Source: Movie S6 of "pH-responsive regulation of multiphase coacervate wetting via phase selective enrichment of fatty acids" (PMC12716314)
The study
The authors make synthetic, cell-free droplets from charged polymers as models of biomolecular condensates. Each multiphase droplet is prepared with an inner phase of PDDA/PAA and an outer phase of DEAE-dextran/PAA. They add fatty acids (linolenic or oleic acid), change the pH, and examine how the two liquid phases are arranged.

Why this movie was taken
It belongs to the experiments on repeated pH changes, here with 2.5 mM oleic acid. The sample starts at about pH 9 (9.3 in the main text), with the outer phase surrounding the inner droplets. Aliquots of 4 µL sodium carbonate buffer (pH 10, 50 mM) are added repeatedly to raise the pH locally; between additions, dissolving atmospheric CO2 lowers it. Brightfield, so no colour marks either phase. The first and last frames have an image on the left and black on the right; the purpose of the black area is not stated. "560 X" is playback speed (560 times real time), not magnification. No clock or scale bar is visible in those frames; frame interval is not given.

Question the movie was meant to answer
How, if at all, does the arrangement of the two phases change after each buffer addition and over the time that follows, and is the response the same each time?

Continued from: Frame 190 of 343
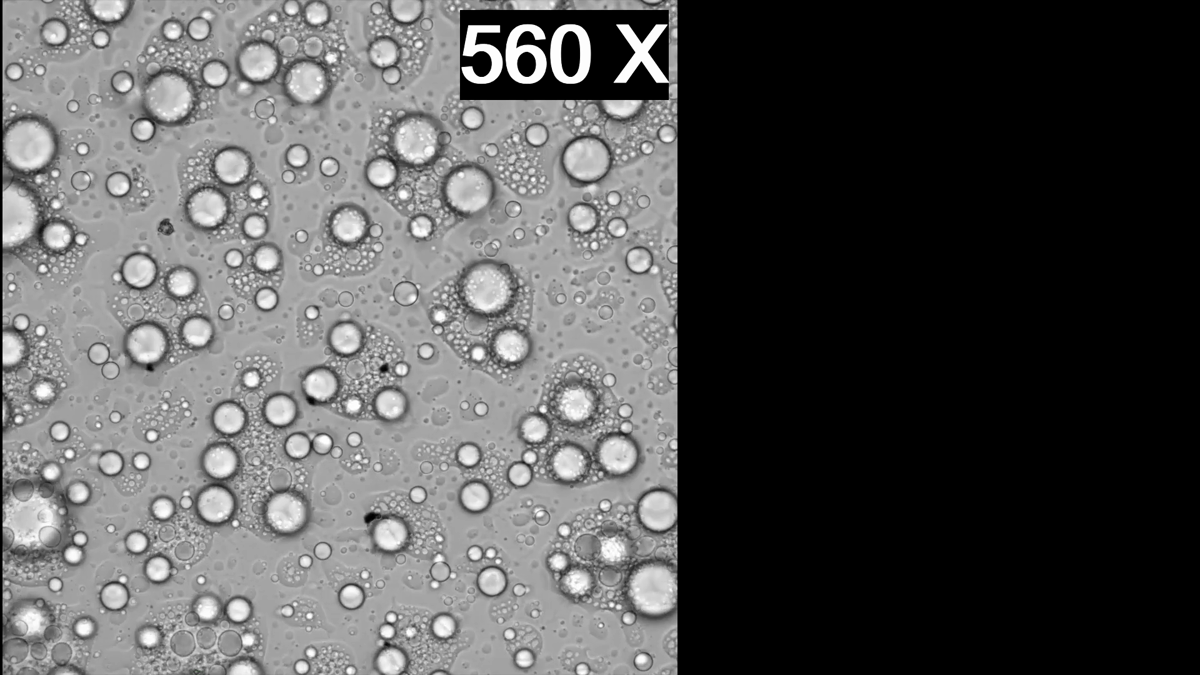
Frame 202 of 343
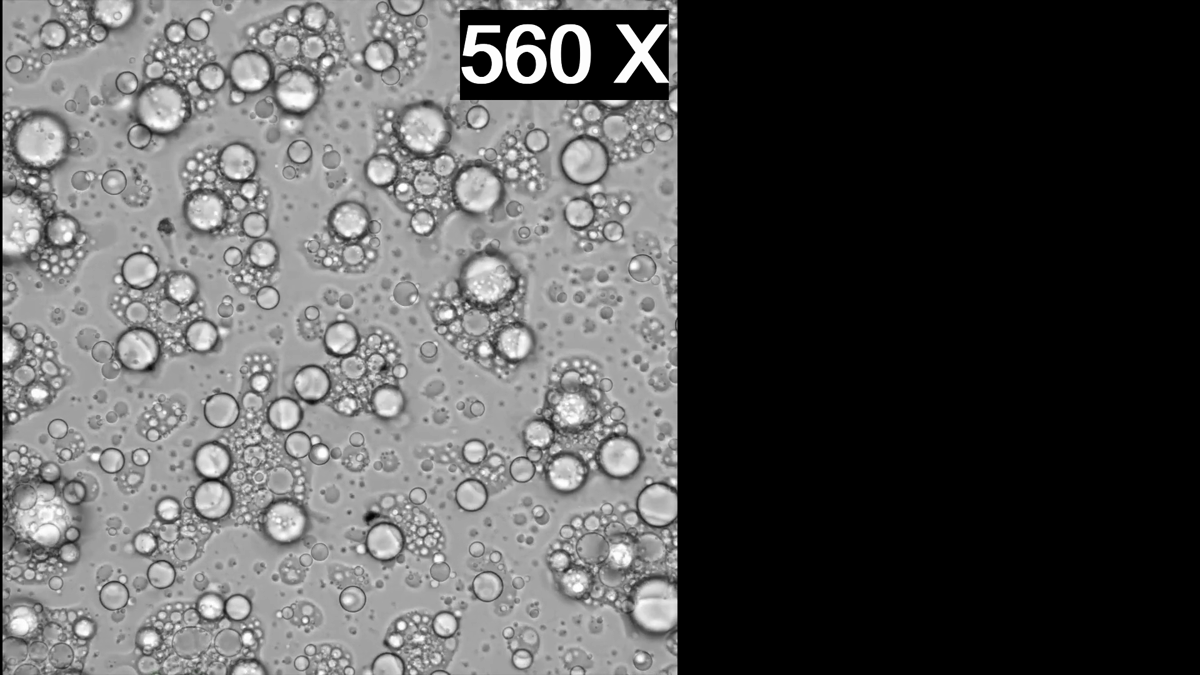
The third cycle has passed from fast separation into slow coarsening, as the previous two did, so the order of the response is repeating. Inner droplets remain at pool margins, while the fine foam inside the outer phase grows into fewer, larger droplets that crowd the pools and make their edges scalloped. Coalescence probably contributes: in the bottom-edge pool, two of the three large round bodies merge around frame 196, leaving a broader, oval body beside the third. Ripening could contribute too.

Sharp lines return on several inner droplets, including the large ones at lower right and top centre, mostly by frames 194–198. Partial outer-phase coverage therefore probably persists after dewetting. Between clusters, many small outer-phase patches are now compact and rounded, consistent with weaker glass wetting.

Touching inner droplets, such as the pair on the left of the central chain, stay unfused, which fits a stabilising oleate layer forming after the pH rise, though slow film drainage would look similar.

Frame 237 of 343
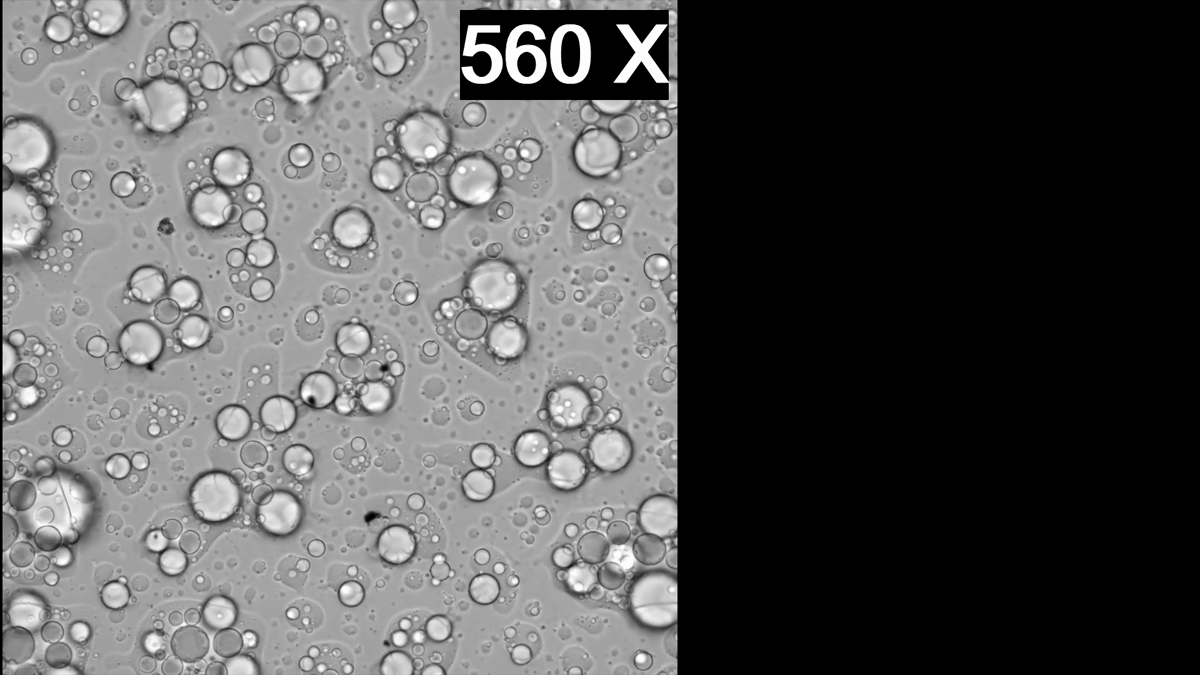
The third cycle moves into recovery: inner droplets fuse, the outer phase clears its foam and spreads, and coverage begins to return, probably as CO2 acidifies the sample and protonates oleate. The touching pair on the left of the central chain, unfused at frame 202, becomes one round droplet between frames 214 and 219, as does a pair near the lower edge. Near-simultaneous fusion in separate clusters suggests that a shared chemical change lowered the barrier, rather than film drainage alone. It comes about 30 frames after separation, somewhat earlier than most fusions seen in cycle two.

Foam coarsens throughout. By frames 231–237 many pools are smooth sheets with wider margins, holding a few large round bodies. Specks on the largest inner droplets merge or disappear; the big lower-left droplet clears last, exposing a sharp line. The left-centre and right-hand clusters tighten by frame 237, consistent with capillary attraction through spreading outer phase. Lines on many inner droplets indicate that engulfment is still incomplete.

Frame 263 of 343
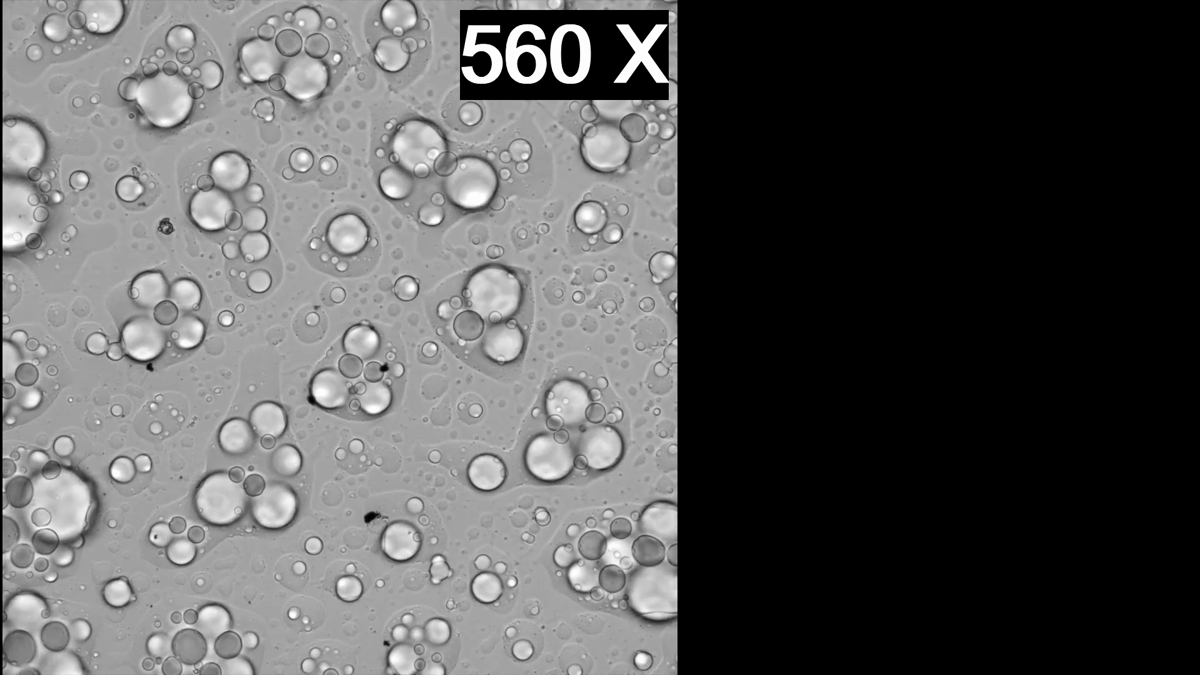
The third cycle repeats the return to engulfment about 60–75 frames after separation, close to cycle two, again probably as CO2 protonates oleate. Outer phase climbs over the inner droplets: lines vanish from most of them, and on the big lower-left droplet the line sweeps to the rim, leaving a short arc there. Clusters reorganise as coverage grows. The pair beside the central cluster leaves it and packs with the three droplets below, consistent with capillary attraction. At lower right, a line persists near one large droplet's rim.

Fusion continues early, then slows. The touching pair at centre-right merges by frame 246, and a pair in the neighbouring cluster is still oval at 250 and round by 254. After that, most crowded inner droplets stay separate, probably kept apart by outer-phase films.

Two large round bodies, in the upper-centre and lower-central clusters, vanish by frame 246 without leaving a visible product. Discharge into the surroundings would fit trapped dilute phase, a stronger clue than their changing contrast.

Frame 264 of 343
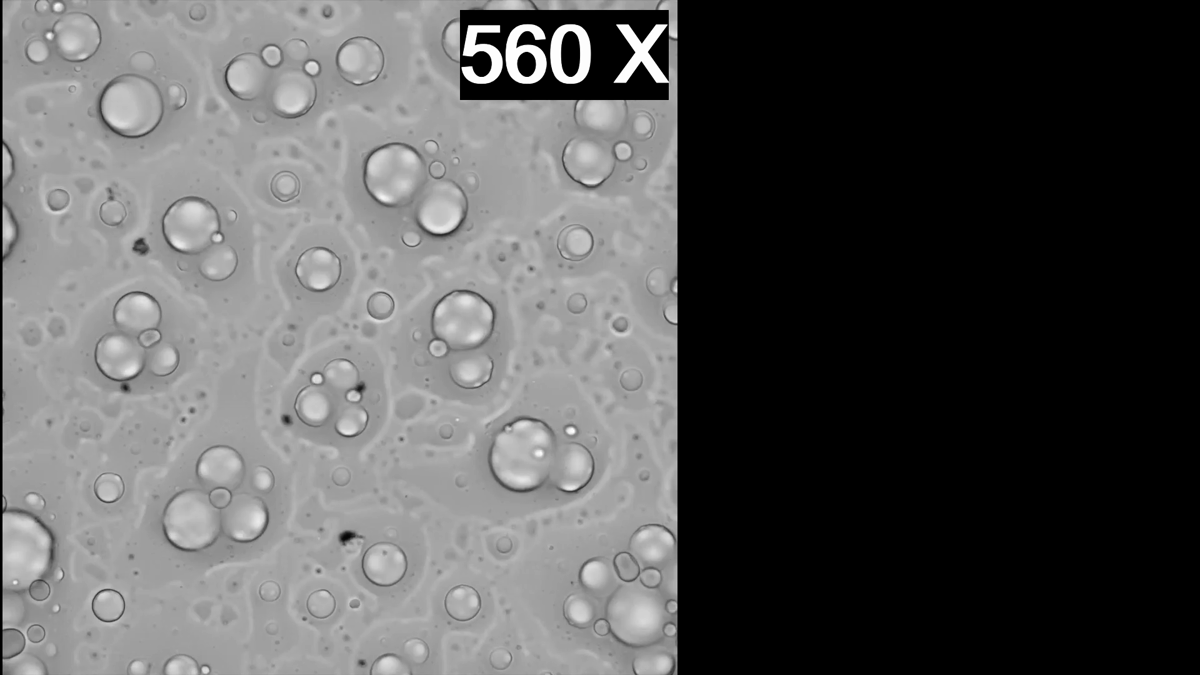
The system has probably aged through an unrecorded interval, because this single step contains far more coarsening than the one or two frames an individual fusion took earlier. Debris keeps its relative positions, so this is the same field slightly displaced, but the order and speed of the changes are lost, and one or more pH cycles could be missing.

Inner droplets have fused within most clusters: the left-centre four become three, the lower-central five become four, and three neighbours at upper centre leave two. All products are round. Many small satellites and trapped round bodies have gone, by fusion, discharge or dissolution.

The outer phase now forms broad, foam-free sheets with pale borders around the remaining inner droplets, and some small droplets show nested outlines. That fits a recovered, largely layered state, though the changed focus makes coverage hard to judge. Neighbouring droplets still stay distinct, so fusion barriers persist. Nothing here shows a fresh separation.

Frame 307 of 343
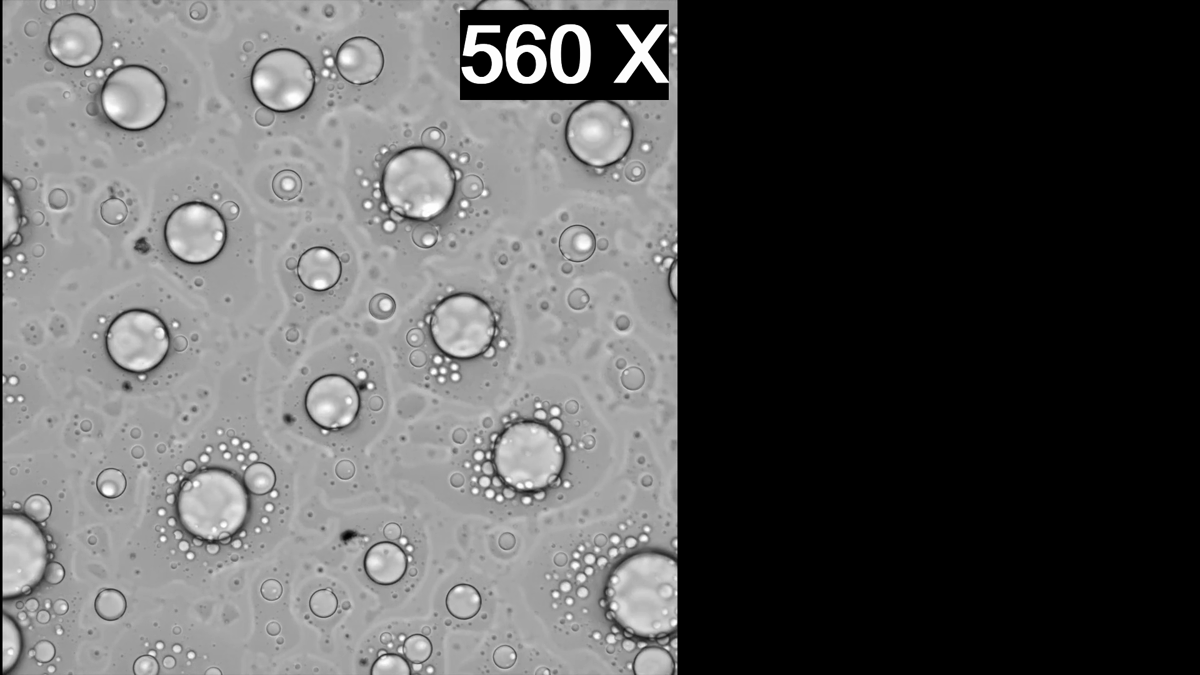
The layered droplets separate again after the gap, so the switch still works, but now inner droplets fuse while they are separating. Between about frames 270 and 278, inner droplets round up and regain dark rims while small round bodies appear around them, again from the bottom of the field upward. This matches earlier separations, so another buffer addition probably raised the pH and ionised oleic acid. It is somewhat slower than before: most of the change takes five to six frames, against about three to four.

Fusion differs most. Two of the left-centre three form a dumbbell at frame 276 and the group is one droplet by 280; the central trio is one by 282. A neighbouring pair merges over frames 276–278. The four in the lower-central group mostly merge by 289, larger pairs by 293, and the lower-right cluster is oval at 293 and round by 300. Most groups are thus single droplets within about 20 frames of separation. This weakens the idea that an oleate layer reliably blocks fusion at high pH; accumulated salt or altered composition might ease film drainage, or covering outer phase may be scarcer.

The small bodies coarsen, then thin out, probably by merging or dissolving. The sheets' pale borders stay fixed throughout, so they may be pinned film or residue and were weak evidence for recovered engulfment. Re-engulfment is not yet evident.

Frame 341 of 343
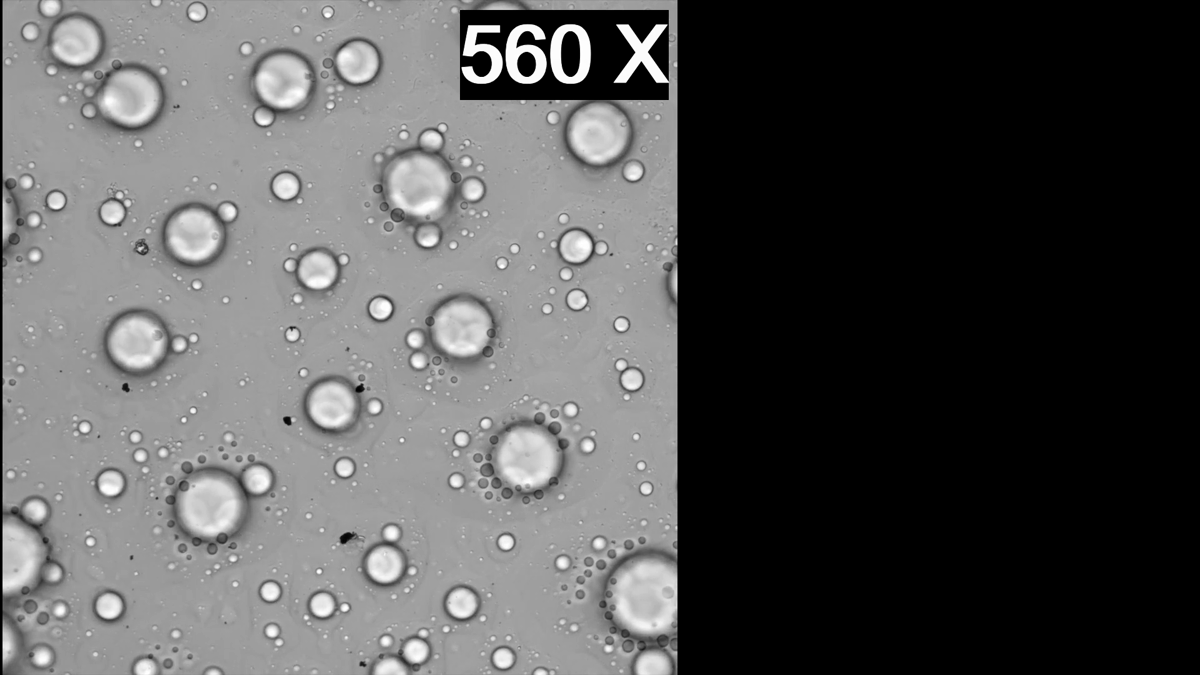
The system has settled into a nearly arrested separated state: the fast fusion after the last separation has stopped, and clear re-engulfment does not follow. Large inner droplets keep their sizes and positions, and touching satellites stay distinct, including one on the large lower-left droplet. The satellites may be outer-phase droplets, which would not mix with the inner phase, or fusion may be slow. Earlier cycles regained engulfment about 60–80 frames after separation. Here, at 60–70, no clusters tighten, so CO2-driven recovery is probably weaker or slower, perhaps because added carbonate buffers the sample.

Focus drifts gradually, so softened rims and fading pale borders cannot be read as recovery; nested outlines in small droplets vanish too, weakening that evidence at frame 264. Yet the drift brightens satellites while darkening the small bodies around large droplets. That opposite response suggests the bodies have lower refractive index than their surroundings, reviving the trapped dilute-phase reading, though different heights could contribute. Some shrink beside the centre-right droplet, probably losing contents.

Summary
Two immiscible polymer liquids, PDDA/PAA inside and DEAE-dextran/PAA outside, arrange themselves by the balance of their interfacial tensions. Oleic acid probably makes that balance pH-sensitive: raised pH gives charged oleate, and CO2 reverses this. Times are in frames because the interval is unknown.

The inner droplets started mostly surrounded (frame 1). They rounded up and moved to the margins of the outer phase at about frames 2–5, again at 87–91, and a third time at 185–188. Each separation began at the bottom of the field and reached the top one to two frames later, like a passing high-pH front. Fine droplets formed in the outer phase as it dewetted, then coarsened. After a pause the pools cleared, inner droplets fused, and outer phase climbed back over the survivors, largely restoring engulfment by about frames 83, 183 and 263. Recovery was therefore much slower than separation, and each cycle left fewer, larger droplets.

An apparent unrecorded gap at frame 264 came with heavy coarsening. A further, somewhat slower separation (270–278) was accompanied by rapid fusion from 276 to 300, then a nearly static state of isolated large droplets at 341, without clear re-engulfment.

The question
The movie answers it partly. The arrangement switches reversibly: separation within a few frames, then gradual return to engulfment over roughly 60–80 frames. Frames 1, 130, 184, 237 and 263 show the alternation, and 184–190 show one separation's onset. Recovery times are approximate, because outer-phase patches merge abruptly at frames 82 and 184, where some time may be missing; the dimming at 184 is an imaging step.

The first three cycles repeat in order and approximate timing but not in outcome, since fusion permanently coarsens the system. The separation after the gap differs, with faster, more extensive fusion and no clear recovery by 341. The study's own description is three consecutive cycles followed by fatigue, which fits, although the movie may simply end before a slow recovery. Additions and pH are not visible, so linking each separation to buffer and each recovery to CO2 relies on the protocol. Brightfield cannot confirm phase identities or complete coverage.

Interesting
1. Fine droplets appear within the outer phase together with dewetting at the first three separations, and small bodies ring the inner droplets at the last. A pH jump may push the outer phase across a demixing boundary, trapping dilute solution. The recurrence is clear. Their dilute nature is moderately supported here by bodies that vanished without a product (by frames 139 and 242); the study's urease-bead movie is described as vacuolisation of the outer phase behind a basic front, and its labelled linolenic-acid movie shows label-poor round inclusions in the outer phase after buffer addition. A dye excluded by the condensates, imaged confocally with oleic acid, would test it.

2. Inner-droplet fusion clusters around pool clearing, at frames 54–58, 136–154, 214–219 and 246–254, as though recovery briefly lowers a barrier before outer-phase films separate neighbours. Confidence is low to moderate: some pairs fused during the third separation, and fusion was fast during and after the last. Measuring zeta potential and fusion rates at fixed pH, with and without oleic acid, would help.

3. The response loses its reversibility late, and few recognisable outer-phase pools remain at frame 341. Accumulated salt, buffering or loss of outer phase could explain this fatigue. Confidence in the cause is low, given the gap and focus drift. Salt-only additions, pH tracking and later re-acidification would separate these causes.

